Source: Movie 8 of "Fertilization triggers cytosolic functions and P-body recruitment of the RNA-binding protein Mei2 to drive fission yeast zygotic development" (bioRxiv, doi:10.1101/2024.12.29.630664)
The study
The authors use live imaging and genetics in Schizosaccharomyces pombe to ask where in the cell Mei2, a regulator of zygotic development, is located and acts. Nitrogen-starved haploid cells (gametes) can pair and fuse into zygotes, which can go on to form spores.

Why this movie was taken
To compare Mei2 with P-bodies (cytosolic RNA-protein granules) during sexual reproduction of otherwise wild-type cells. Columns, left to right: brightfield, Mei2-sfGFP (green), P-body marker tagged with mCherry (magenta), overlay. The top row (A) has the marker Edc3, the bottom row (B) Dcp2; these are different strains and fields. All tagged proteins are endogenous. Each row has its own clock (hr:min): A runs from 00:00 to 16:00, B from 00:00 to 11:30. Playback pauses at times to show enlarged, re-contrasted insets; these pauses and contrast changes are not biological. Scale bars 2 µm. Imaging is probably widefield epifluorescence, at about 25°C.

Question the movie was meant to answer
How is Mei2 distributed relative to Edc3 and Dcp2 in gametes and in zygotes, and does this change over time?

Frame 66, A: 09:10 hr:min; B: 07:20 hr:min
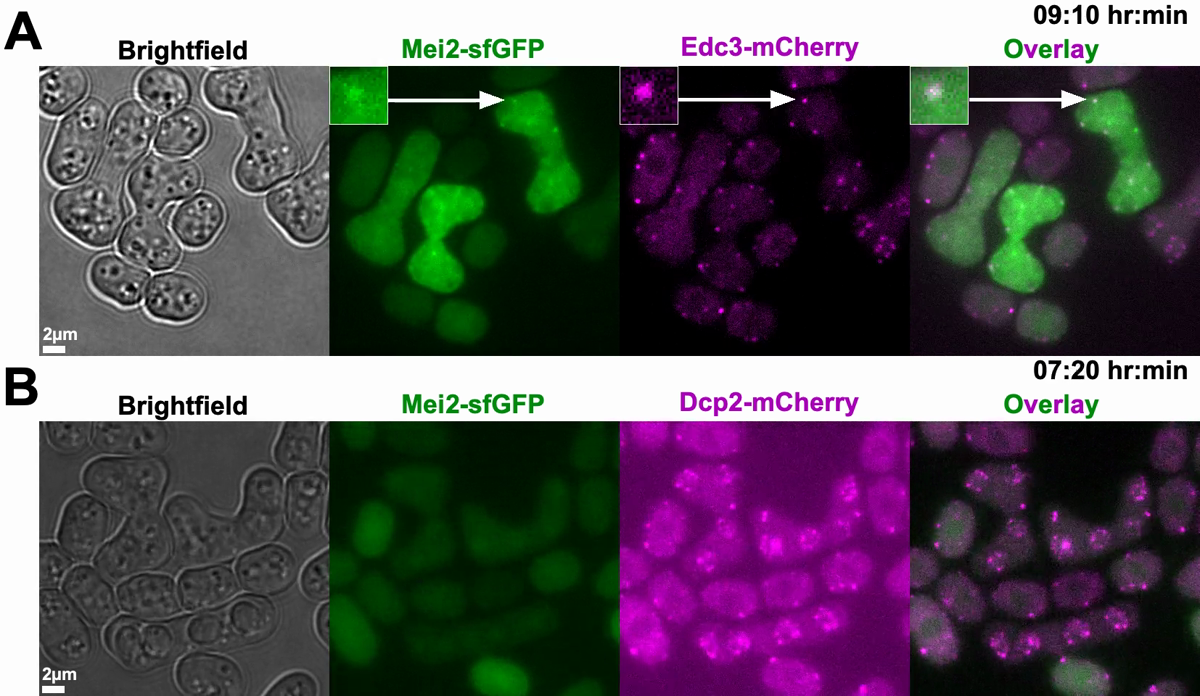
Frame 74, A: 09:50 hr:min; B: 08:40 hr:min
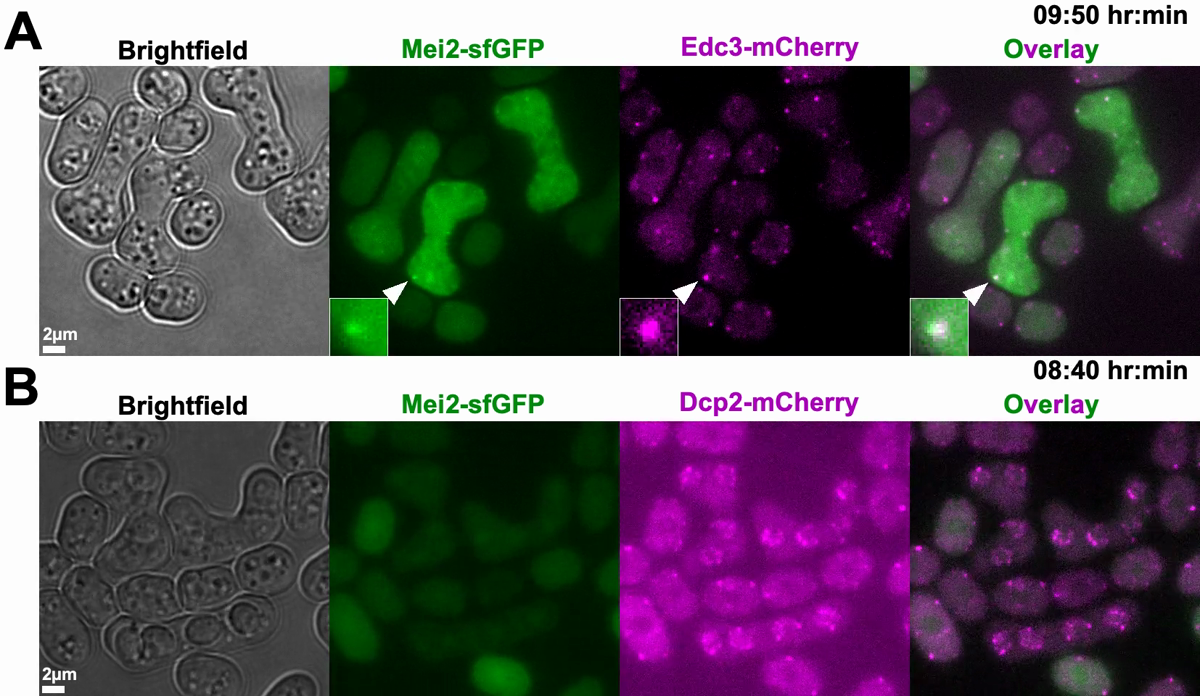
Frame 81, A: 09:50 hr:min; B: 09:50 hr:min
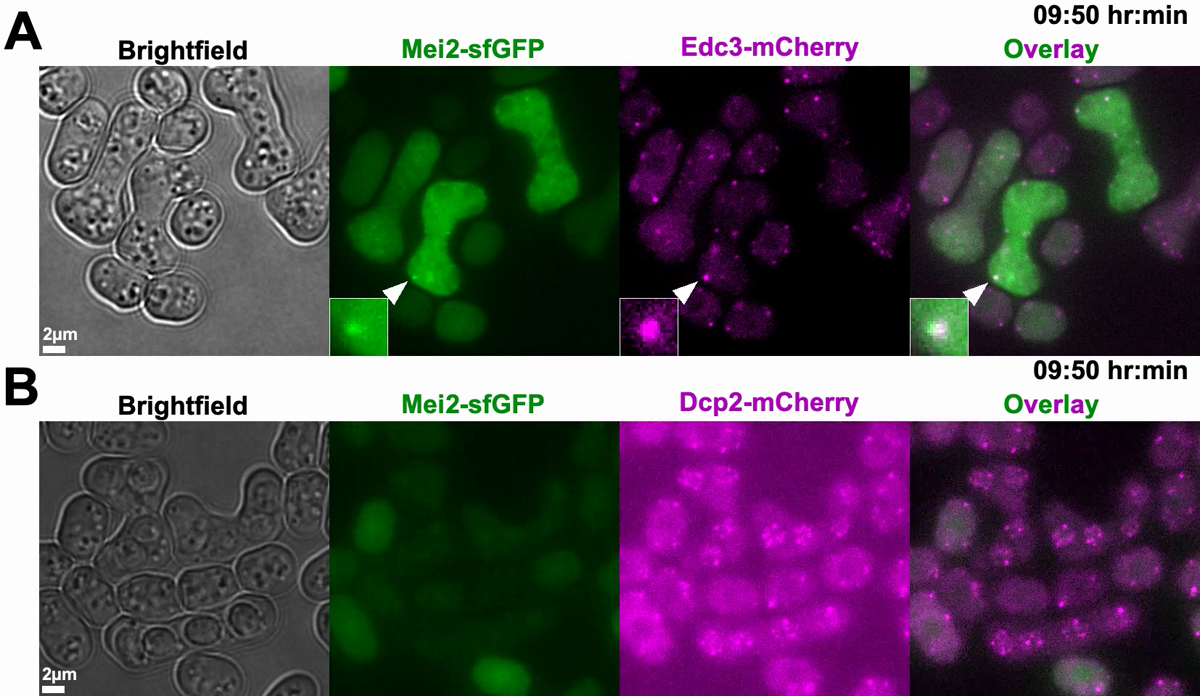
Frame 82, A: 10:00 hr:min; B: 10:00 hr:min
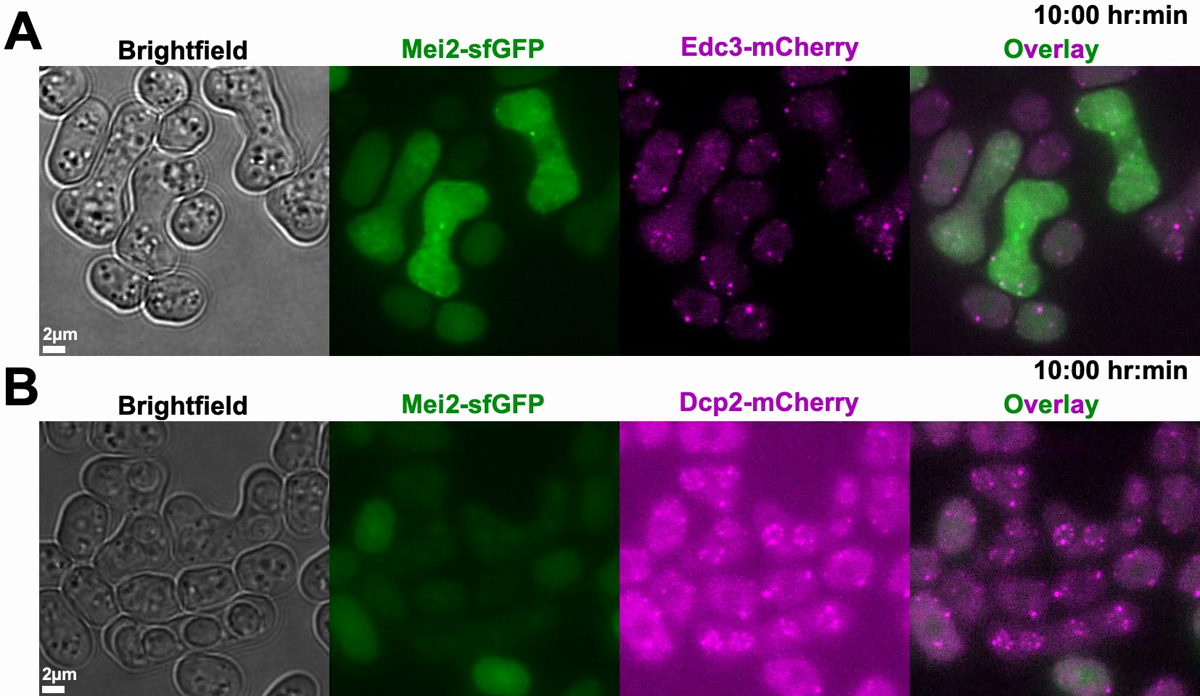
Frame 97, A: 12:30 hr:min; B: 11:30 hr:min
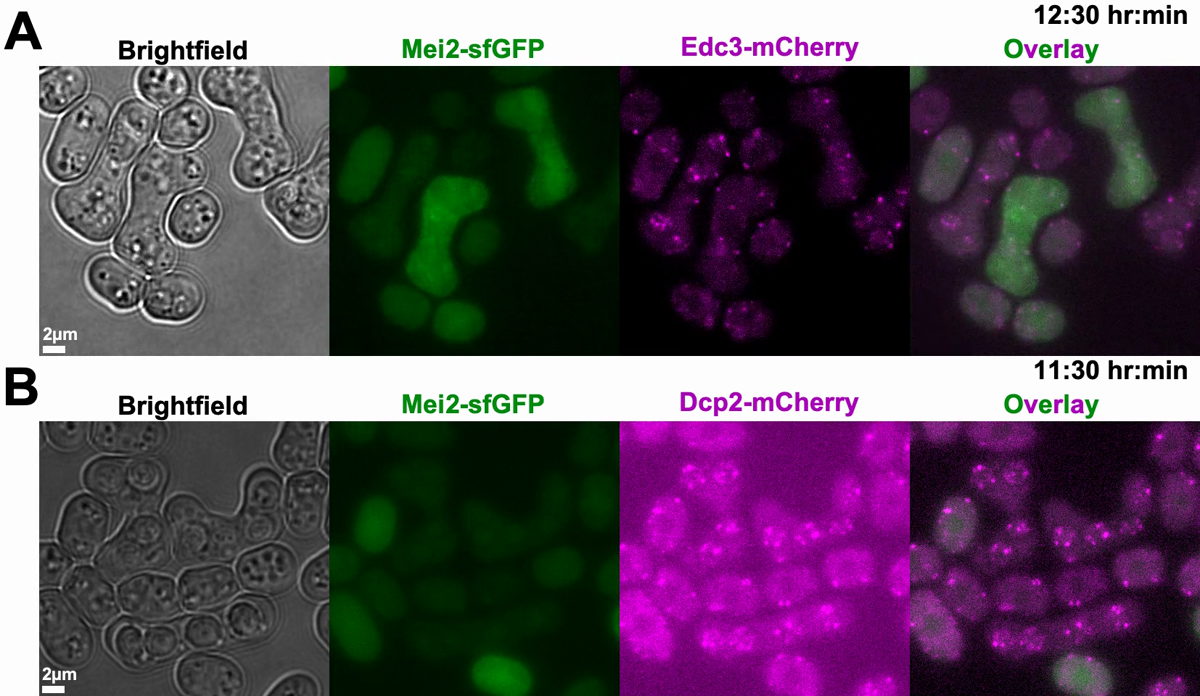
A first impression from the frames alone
P-bodies appear to dissolve briefly before late meiosis, then re-form as groups around the probable meiotic products. Frames: the third zygote's Edc3 becomes largely diffuse at about 12:50 to 13:50, then returns as granules grouped in both halves by 15:00. The second zygote looks similar, mostly diffuse around 10:50 to 12:00 and granular from about 12:30. The first also shows raised diffuse Edc3 with few foci around 09:10 to 09:50, then many granules from 10:00. The order matches fusion order, and in each case the diffuse phase lies close to when Mei2 gathers in broad or paired regions. Inference: a cell-cycle signal around meiosis I, such as CDK, DYRK or polo kinase activity, or release of mRNA for translation, disperses P-bodies before they are rebuilt around the products. If so, the late clusters are newly assembled rather than the old granules moved. One focal plane could produce the same look in a single cell, but recurrence in three zygotes makes that less likely. The first zygote is the weakest case.

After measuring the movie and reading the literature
RNA granules thin slightly, then regroup around spores
In mating fission yeast, the share of a P-body protein held in RNA granules fell modestly before the second meiotic division in three of five measurable zygotes, and then rose as granules gathered in groups, in one strain where spores form.

After two fission yeast cells fuse, the zygote goes through two meiotic divisions and packs four nuclei into spores. The first reader thought P-bodies dissolve briefly and re-form around the products. Z-stacks, a nuclear marker in the same cells and kinase mutants would be needed to prove this and were not available. What can be seen is a firm late regrouping and a modest, less certain dip.

I measured the share of marker signal held in granules, left out paused and noisy periods, and aligned zygotes to the sharp fall of Mei2. Afterwards the share rose 3.2 to 4.3 fold in 4 of 4 Edc3 zygotes, against at most 1.7 in unfused cells; with Dcp2 it rose 3.8 and 2.5 fold, with one control window at 2.8. Dcp2 granules form three to four ring-like groups, where spores appear in the zygote examined closely.

Before the Mei2 fall, the share dropped to 0.65, 0.64 and 0.46 in 3 of 3 Edc3 zygotes with a baseline, the first two only just outside the control range. With Dcp2, 0 of 2 fell outside it. The diffuse signal rose 8-25%. However, the number of detected peaks hardly changed, granules stayed visible, and the minima were not below the lowest control cell. 'Dissolve' is too strong.

Movie 2, which has a nuclear marker, places the sharp Mei2 fall near meiosis II. The dip is then likely in late prophase and meiosis I, but this is carried over from other cells.

In Movie 10, a mutant with Mei2 under another promoter, 3 of 4 zygotes show low then higher granular Edc3 after Mei2 has mostly faded; the fourth stays low. This argues against Mei2 loss as a required trigger. But the low phase is long, two of the three had higher levels earlier, and spores were not clearly seen.

The main rival is movement. Fission yeast lipid droplets scatter in meiosis I, cluster at nuclei and enter spores; P-bodies may be gathered likewise, and single-plane images are possible. The late share, 1.8-2.5 times the early mean, favours some growth of granules but does not exclude better focus. Edc3 may also leave while Dcp2 stays.

The source figures opened for this experiment, 4D and S4G, are stills about Mei2. P-body loss and rebuilding is reported in mammalian mitosis (abstract), and persistence in budding yeast. I found no report in fission yeast meiosis. This is a new case of a known kind, with its cause untested.

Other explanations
1. Relocation without dissolution (about 40%): granules leave the imaged plane and are later gathered at nuclei and enclosed by forespore membranes. For: lipid droplets do this (PMC5312105); ring-like groups; peak number nearly unchanged; single-plane imaging is possible. Against: diffuse signal rises and the late fraction exceeds the early mean, though better focus of central granules could add to both.
2. Edc3 leaves while a Dcp2 core stays (about 15%, may coexist): dip outside the null for Edc3 only. Against: Dcp2 has high background and two measurable zygotes.
3. New diffuse protein dilutes the fraction (about 15%, may coexist): total signal rose 1.04-1.25 fold, too little alone for 0.46-0.65.
4. Global focus, bleaching, scaling or repeats as the whole cause (about 3%): same-frame controls lack the rise; brightfield sharpness 12.8-13.4 from 7 h; saturation at most 0.3%.
5. Chance in the dip (about 15%): two of three are just outside an overlapping null and windows were post hoc.
6. Mei2 loss as trigger (about 5%): argued against by Movie 10.
The percentages overlap because several can hold together.

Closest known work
Nearest opened: PMC5312105. S. pombe lipid droplets scatter in meiosis I, cluster around two nuclei before meiosis II and partition into forespores. Same organism and spatial sequence; different structure. Left as new: P-body markers do a similar regrouping, with more signal in granules afterwards.
PMC4053424 (opened): budding yeast Edc3 bodies persist through mitosis in low glucose; it cites mammalian disassembly. Differs: mitosis, no dissolution.
PMC3534667 (abstract only): mammalian P-bodies disassemble before division and reassemble in late cytokinesis, with Dcp1a hyper-phosphorylated. Same cycle of loss and rebuilding; mitosis, other cells.
PMC13615683 (abstract only): DYRK1B regulates P-bodies; a lead only.
PMC13322200 (abstract only): Rim4 releases mRNAs at meiosis II in budding yeast; not about P-bodies.
Nine searches showed no paper on P-bodies through fission yeast meiosis.

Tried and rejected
Spot decline before 5:30 in row A: rejected, image noise changed. Spot count as evidence of dissolution: nearly flat. Dcp2 as equal support for the dip: not outside its null. Full dissolution: granules persist. Mei2 loss as required trigger: argued against by Movie 10. Global focus, saturation and inset arrows: excluded or too small. A check returned no output and a check failed partway; rerun as 13 and 37.

